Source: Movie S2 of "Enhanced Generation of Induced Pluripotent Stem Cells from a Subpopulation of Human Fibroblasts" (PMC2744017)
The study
The authors sort a primary adult human dermal fibroblast line (HUF1, healthy male donor) by surface level of the antigen SSEA3, transduce the sorted cells with retroviruses carrying OCT4, SOX2, KLF4 and cMYC, and compare their reprogramming. Resulting lines are then characterised.

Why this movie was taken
It is part of the in vitro differentiation test of one line, HiPS-2C, derived from the SSEA3-selected cells (top 10% of the sort). Embryoid bodies were grown in suspension for 8 days in DMEM + 20% FBS, then moved to gelatin-coated dishes to attach and differentiate spontaneously for up to about 3 weeks. A companion movie shows a line from unsorted cells. This is a single view; no fluorescent marker or stain is described for it, so colours should not be read as reporters. The paper does not give the microscope settings, exact culture day, frame interval, playback speed or scale, and does not label structures in the frames.

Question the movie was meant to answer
What, if anything, do the differentiated cells do during the recording, where in the field, and with what timing?

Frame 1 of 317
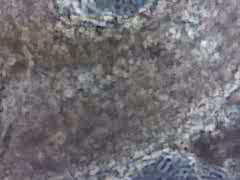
The tissue is an embryoid body outgrowth from the iPSC line HiPS-2C, attached to gelatin and differentiating without directed signals. In suspension, aggregation and serum push pluripotent cells out of self-renewal, and local signalling then commonly yields mixtures of ectoderm, mesoderm and endoderm derivatives. After plating, cells migrate outward while the core stays thick and multilayered.

Here a dense, granular mass of closely packed cells fills most of the view, too thick for individual outlines to resolve. It borders two smoother, more translucent areas, at the upper and lower edges, which are probably thinner outgrowth or fluid-filled cavities; the lower one carries fine streaks that could be elongated cells or folds. The contrast reflects tissue thickness and texture, so it cannot identify cell types.

The recording tests whether any of these cells have acquired a working, visible function. In other human pluripotent cultures, cardiomyocytes arising in such outgrowths contract spontaneously: pacemaker-like depolarisation triggers calcium entry, calcium drives actomyosin shortening, and gap junctions synchronise neighbours. Contraction would appear as repeated, local displacement that returns to its starting position, unlike slow migration or whole-dish drift. One still frame cannot show whether this tissue is resting or already active, so it serves as the positional reference.

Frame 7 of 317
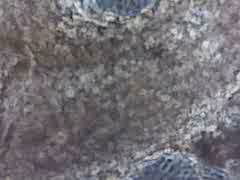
The outgrowth shows no clear contraction over this interval. The dense cell mass, the smooth areas above and below it, and the streaks in the lower one keep nearly the same shape and spacing. The small offset is similar across widely separated landmarks, as expected from slight stage or dish movement. A local twitch should instead pull neighbouring tissue toward an active patch and then let it recoil. The patchy changes in cell texture come and go as the video compression refreshes, so they do not report cell activity.

This does not show that contractile cells are absent. If cardiomyocytes are present, they could be between beats, when calcium has been returned to stores or pumped out and the actomyosin is relaxed. Equally, this tissue may be non-contractile, or may move too little to resolve in so thick a mass. With the frame interval unknown, this quiet stretch gives no beat rate, only a baseline for judging later motion.

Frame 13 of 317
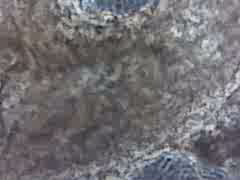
The outgrowth starts to contract: its dense mass holds its resting shape until about frame 10, then moves away from the left flank over the next three frames. The paler mid-mass cells and the tissue below the left-flank fold lead this movement, and a curved crease begins to form on the far side of the paler cells. The apex and streaks of the lower smooth area nearly hold their place against the tissue, so whole-dish drift cannot explain the deformation. Compression smears low-contrast texture in blocks during the movement, but recognisable cells are displaced as well as blurred.

A quick local strain after a quiet start fits a contractile patch shortening and dragging its neighbours through cell junctions and shared matrix. Migration would not displace this much tissue in three frames. The left-flank fold itself has hardly moved yet, so it is probably passive tissue at the edge of the pull. Recoil has not yet been seen, so this is an onset and not a full beat, and neither a rhythm nor a cardiomyocyte identity can be assigned.

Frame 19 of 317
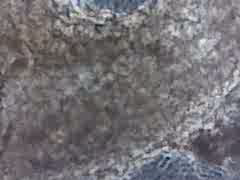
The outgrowth completes its first visible twitch. The paler mid-mass cells reach their furthest point from the left flank at about frames 14 and 15, with the curved crease beyond them. They then slide back, slowly at first and fastest in the final frame, when the crease disappears. The left-flank fold lags: it is still being drawn toward the middle while the mid-mass has begun to relax, and it snaps back only at the end. The abrupt shift toward the left flank in the last frame is therefore recoil and not a new pull.

Part of that last shift is not contraction. The whole field, including the apex of the lower smooth area, also slides in the same direction over these frames, which exaggerates the apparent movement of the upper rim and the bright right-flank cluster.

A fast shortening, a brief hold and a return toward the starting shape fit a calcium-triggered contraction. Calcium would drive actomyosin shortening, then fall as stores and membrane transporters clear it, letting stretched matrix and neighbours pull the tissue back. Cardiomyocytes are the likeliest source. The fold's delay suggests that it is dragged and not the origin of force. One cycle does not establish a rhythm.

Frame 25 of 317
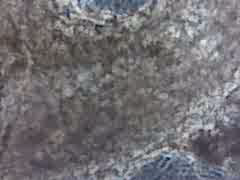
The outgrowth has finished relaxing and is now at rest between beats. The last trace of recoil in the mid-mass is over within about one frame. After that the paler cells, the left-flank fold and the apex and streaks of the lower smooth area keep their relative positions, and the curved crease does not return. The bright cluster on the right flank moves very slightly back, probably settling after the recoil carried it a little past its resting place, though slow movement of the whole field makes this uncertain. The sharper cell texture that builds up in the dense mass is compression recovering detail, not cells changing shape.

Because the tissue returns to the layout it had before the twitch, the deformation was elastic. This fits cross-bridges that have detached as calcium fell, leaving stretched matrix and neighbouring cells to restore the shape. If cardiomyocytes drive the movement, pacemaking cells would now be depolarising slowly toward the next threshold. No second contraction has followed yet, so there is still no rhythm to measure.

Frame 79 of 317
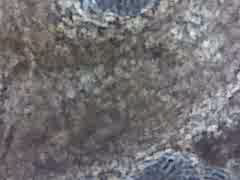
The outgrowth is beating: it contracts twice more in this interval, starting at about frames 37 and 62, or 25 frames apart. Each time the dense mass jumps away from the left flank within one to three frames, stays displaced for about three or four, then returns to its resting shape by about nine frames after the start. The tissue then rests for longer than it was shortened. The paler mid-mass cells and the tissue below the left-flank fold move furthest, while the fold and the rim of the upper smooth area move less and the apex of the lower one stays nearly fixed. Dish movement alone therefore cannot explain it.

A fast onset, slower return and long pause fit calcium-triggered actomyosin shortening followed by calcium removal and elastic recoil. Spontaneous cardiomyocytes are the likeliest source, though motion alone cannot prove identity. The fold is probably passive tissue tugged by the mass, since it reaches its furthest point toward the middle only when the mid-mass is already returning.

Between beats the architecture is unchanged apart from a small offset shared by the whole field, so the tissue is not visibly remodelling. With no known frame interval, beats per minute do not follow.

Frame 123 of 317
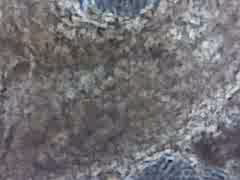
The outgrowth contracts twice more, starting at about frames 86 and 112, so beating is now a repeated cycle with a spacing near 25 frames. Each time the paler mid-mass cells and the tissue below the left-flank fold move away from the left flank within one or two frames, stay near their furthest point for about three, then return over the next five or so. The left-flank fold and the rim of the upper smooth area follow with smaller movements, and the apex of the lower one barely moves, so the force is local. A stray dish jolt would not recur at the same site with the same shape and spacing.

The repeat suggests a fixed excitable patch, probably cardiomyocytes coupled by gap junctions and paced by a few spontaneously depolarising cells. The long rest, roughly twice as long as the visible twitch, probably includes slow depolarisation back to threshold. Smooth or skeletal muscle cannot be excluded without markers.

The resting architecture is recovered after each twitch, so the pull seems elastic and fully reversible. The softer mid-mass texture during movement is compression.

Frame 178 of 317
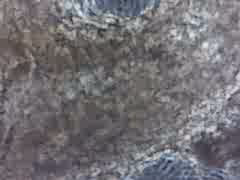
The outgrowth keeps beating with essentially the same waveform, contracting at about frames 137 and 162 in this interval, so the contractile tissue is cycling stably, without visible fatigue or contracture. In each beat the tissue deforms within one or two frames, stays near its furthest point for three or four, and has nearly recovered by about the eighth frame. It then rests again.

The paler mid-mass cells move away from the left flank by about the same distance as in earlier twitches, roughly 2% of the width of the view. The left-flank fold moves less and reaches its furthest point toward the middle later, as the mid-mass begins to return. Coupled contractile cells may span the dense region, or a smaller patch may be dragging passive neighbours through junctions and matrix. The fold's delay suggests that it belongs to the dragged tissue. The apex of the lower smooth area hardly moves.

At rest, the fold, mid-mass and both smooth areas match their earlier layout, so repeated loading has caused no visible remodelling. The even spacing, again about 25 frames, strengthens the cardiomyocyte reading, but cell identity remains unproven.

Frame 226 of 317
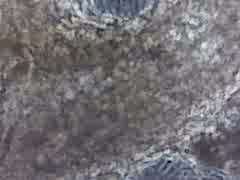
The outgrowth is still beating through the same excitation-contraction cycle, with twitches starting at about frames 187 and 212 and no visible weakening or change in resting structure. In each one the tissue deforms within one or two frames, stays near its furthest point for about three, then recovers over the next four or five and rests. This brief, stereotyped waveform is what a calcium transient that rises and is cleared in the same way on each beat would produce.

The mid-mass shows the strain clearly. Its paler cells move away from the left flank and a curved crease appears on their far side, then both reverse. The left fold moves less and later, and the bright right flank barely shifts. Tissue is therefore stretched between the fold and the paler cells and squeezed together between those cells and the right flank, so a contractile focus probably lies in or just beyond the mid-mass. This favours the left fold being dragged passively, although compression blurs the crease. The interval between the twitches, about 25 to 26 frames, matches the earlier spacing. Coupled cardiomyocytes remain the likeliest cause, but identity and absolute rate are still unproven.

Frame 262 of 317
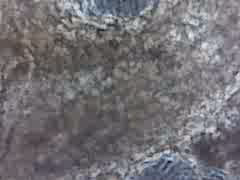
The contractile tissue completes another twitch and then stays relaxed, so most of this interval is the quiet phase between beats. The tissue rests until about frame 234, and the first movement is seen in the next frame, 23 to 24 frames after the previous onset. The mid-mass is fully strained by about frame 238, with the left fold blurred and displaced. It holds that shape for about three frames, largely recovers over the next four, then rests for at least fifteen. Rest is thus the longer phase, as expected if calcium is cleared quickly but the membrane takes longer to reach threshold again. One frame is repeated during the rise, so the onset speed cannot be judged exactly.

The curved crease beyond the paler cells returns at the same site and vanishes as they recoil. I had worried that compression might distort it, but its recurrence makes it a real fold, probably tissue buckling where a contractile patch meets softer neighbours. The resting layout again recovers, consistent with an elastic tissue driven by one stable focus, probably cardiomyocytes.

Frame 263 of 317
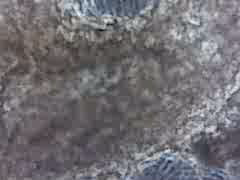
The contractile tissue leaves rest and starts another twitch, with most of the visible shortening appearing within a single frame step. The paler mid-mass cells jump away from the left flank, the tissue below the left-flank fold moves with them, and the curved crease re-forms on the far side of the paler cells. The fold and the rim of the upper smooth area shift much less, and the lower apex stays fixed, so this is local strain rather than a dish shift.

The onset is as sharp as in most earlier beats, although compression may have held back some motion before releasing it. A sharp start after a long rest fits cells reaching threshold together: an action potential spreads through gap junctions, calcium enters and triggers more release from stores, and actomyosin shortens across the patch almost at once. Probably these are cardiomyocytes, with neighbours dragged through matrix and junctions. The crease returning at the same site supports a fixed focus. Recoil is not yet visible.

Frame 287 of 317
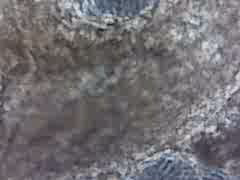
The contractile tissue relaxes from the twitch that had just begun, rests, then fires again at frame 287, giving a beat-to-beat interval of about 24 frames from one onset to the next. Four frames after the first visible shortening, the mid-mass cells are already moving back toward the left flank while the fold there is still displaced. Both are almost back at rest by the eighth frame and hold still for about fifteen more. In frame 287 the paler cells move away again and the lower part of the fold blurs, much as in the last twitch.

The spacing is close to that of the earlier twitches, which supports steady pacing, probably by cardiomyocytes that slowly depolarise to threshold during the long rest and recruit coupled neighbours. An irregular trigger or repeated disturbance would be less likely to give such matching cycles. Without a frame interval, the rate per minute remains unknown, and cell identity still needs markers.

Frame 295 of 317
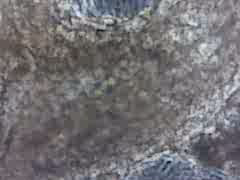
The contractile tissue passes from full shortening into relaxation in the twitch just begun. The paler mid-mass cells reach their furthest point one frame after the onset and stay there for about three frames, with the curved crease on their far side. They then recoil gradually toward the left flank as the crease fades, and have covered about three quarters of the way back by the end. The left fold is still moving toward the middle while this recoil starts, then sharpens and returns. The bright right-flank cluster shifts slightly toward the left flank and the upper rim eases back too, much less than the mid-mass, while the lower apex stays nearly fixed, so the recovery is mainly local.

A brief shortened phase followed by recoil fits calcium staying high, then falling as stores and membrane transporters clear it, so cross-bridges detach and stretched matrix pulls the tissue back. These are probably cardiomyocytes.

The hold matches the previous beat, but the recoil is somewhat slower. Half recovery comes about seven frames after onset, compared with about five before. Earlier beats cover the same range, and compression may delay small motions, so a change in relaxation is not established.

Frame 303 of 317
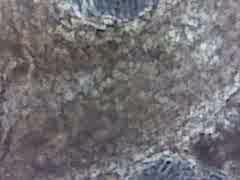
The contractile tissue enters the quiet phase between beats, having finished relaxing from the last twitch. The remaining recoil in the mid-mass is over within about two or three frames. After that, the paler cells, the left-flank fold, the bright right-flank cluster and the rims of both smooth areas hold position through the rest of the interval, and the crease beyond the paler cells does not return. The cell texture that sharpens in the mid-mass and right flank is compression refining detail on still tissue.

Holding one shape for about six frames fits calcium already lowered and cross-bridges detached, while pacemaking cells, probably cardiomyocytes, drift slowly back to threshold. No second or premature contraction interrupts the rest. If the earlier spacing of about 24 to 26 frames holds, the next twitch should begin around frames 311 to 313, so this silence is expected rather than a sign of failing activity. That next onset will test whether the pacing is truly regular.

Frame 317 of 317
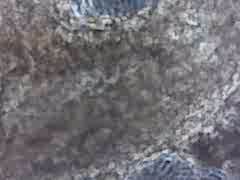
The contractile tissue ends its rest and fires once more, so the beating continues to the end of the movie. The paler mid-mass cells and left-flank fold hold still until about frame 311, then the tissue begins to move at 312 and is strongly displaced one frame later. The curved crease re-forms beyond the paler cells and is still there at the end. The last frame shows the first slight return of the paler cells, but full recoil is not seen. The upper rim also shifts, by roughly a third as much, and the bright right-flank cluster only slightly, while the lower apex stays nearly fixed, so the strain again centres on the mid-mass.

This onset falls about 25 frames after the last one, inside my predicted window, so the pacing is regular to within about a frame. Small variation of that size may be real, if pacemaking cells drift to threshold at slightly different speeds, or may come from frame timing. The recurrent local shortening strongly supports spontaneous contraction, probably by coupled cardiomyocytes, though identity needs markers or electrical recording, and beats per minute cannot be derived.

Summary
The HiPS-2C outgrowth contains contractile tissue, probably cardiomyocytes coupled by gap junctions, that drags softer neighbours with it. Each beat probably starts when pacemaking cells reach threshold. Calcium then drives actomyosin shortening, and clearance lets stretched matrix and neighbours recoil.

The tissue is quiet for the first ten frames, then beats to the end of the movie. Thirteen contractions begin at about frames 11, 37, 62, 86, 112, 137, 162, 187, 212, 235, 263, 287 and 312. The shift at frame 19 is the recoil of the first beat, exaggerated by a slide of the whole field. In each beat the mid-mass moves away from the left flank, usually within one or two frames, stays near its furthest point for about three, recovers by about the eighth or ninth frame and then rests longer. The movement is about 2% of the width of the view and does not decline over thirteen beats, and the resting architecture persists, so contraction is reversible, without visible fatigue or remodelling.

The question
The movie answers clearly that part of the outgrowth contracts spontaneously and repeatedly. Movement is largest in the paler mid-mass cells and in the tissue below the left-flank fold. It is less than half as large in the fold and the rim of the upper smooth area, slight at the right flank, and absent at the apex of the lower smooth area, so dish movement cannot explain it. Because tissue at the edge of the view also moves, the pull may extend beyond the field.

Timing is answered in frames. The twelve intervals average 25.0 frames, with a standard deviation of about 0.8, and the tissue is more than half displaced for about six frames per beat. A few repeated frames limit precision. Beats per minute cannot be derived, and cardiomyocyte identity is likely but unproven.

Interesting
First, the rhythm is regular to within about a frame over thirteen beats. One dominant pacemaking group could be entraining the patch. I am confident of the regularity, less so of its cause. In other work, iPSC-derived pacemaker cardiomyocytes carry a funny current with the properties expected of pacemaker cells (PMC8245366). Calcium imaging or multielectrode recording with an If blocker such as ivabradine would test its role here, although ivabradine can also inhibit the hERG current (PMC8138577).

Second, tissue stretches between the left fold and the paler mid-mass cells, while it is squeezed together between those cells and the right flank, where a curved crease re-forms each time. The fold reaches its furthest point toward the middle several frames after the mid-mass, as passively dragged, viscous tissue might. The active cells may therefore lie in or beyond the mid-mass. I am confident of the movement, less so of where the force arises. Troponin T and connexin 43 staining of the same field could separate active from dragged cells.

Third, shortening is fast and recoil slower: half recovery comes about five to seven frames after onset, and varies by more than the onset spacing would suggest. This could reflect variable calcium clearance in immature cells or elastic recoil of the surrounding matrix. Confidence is low, since compression may delay motion. Uncompressed, timed video with simultaneous voltage and calcium dyes would distinguish these.

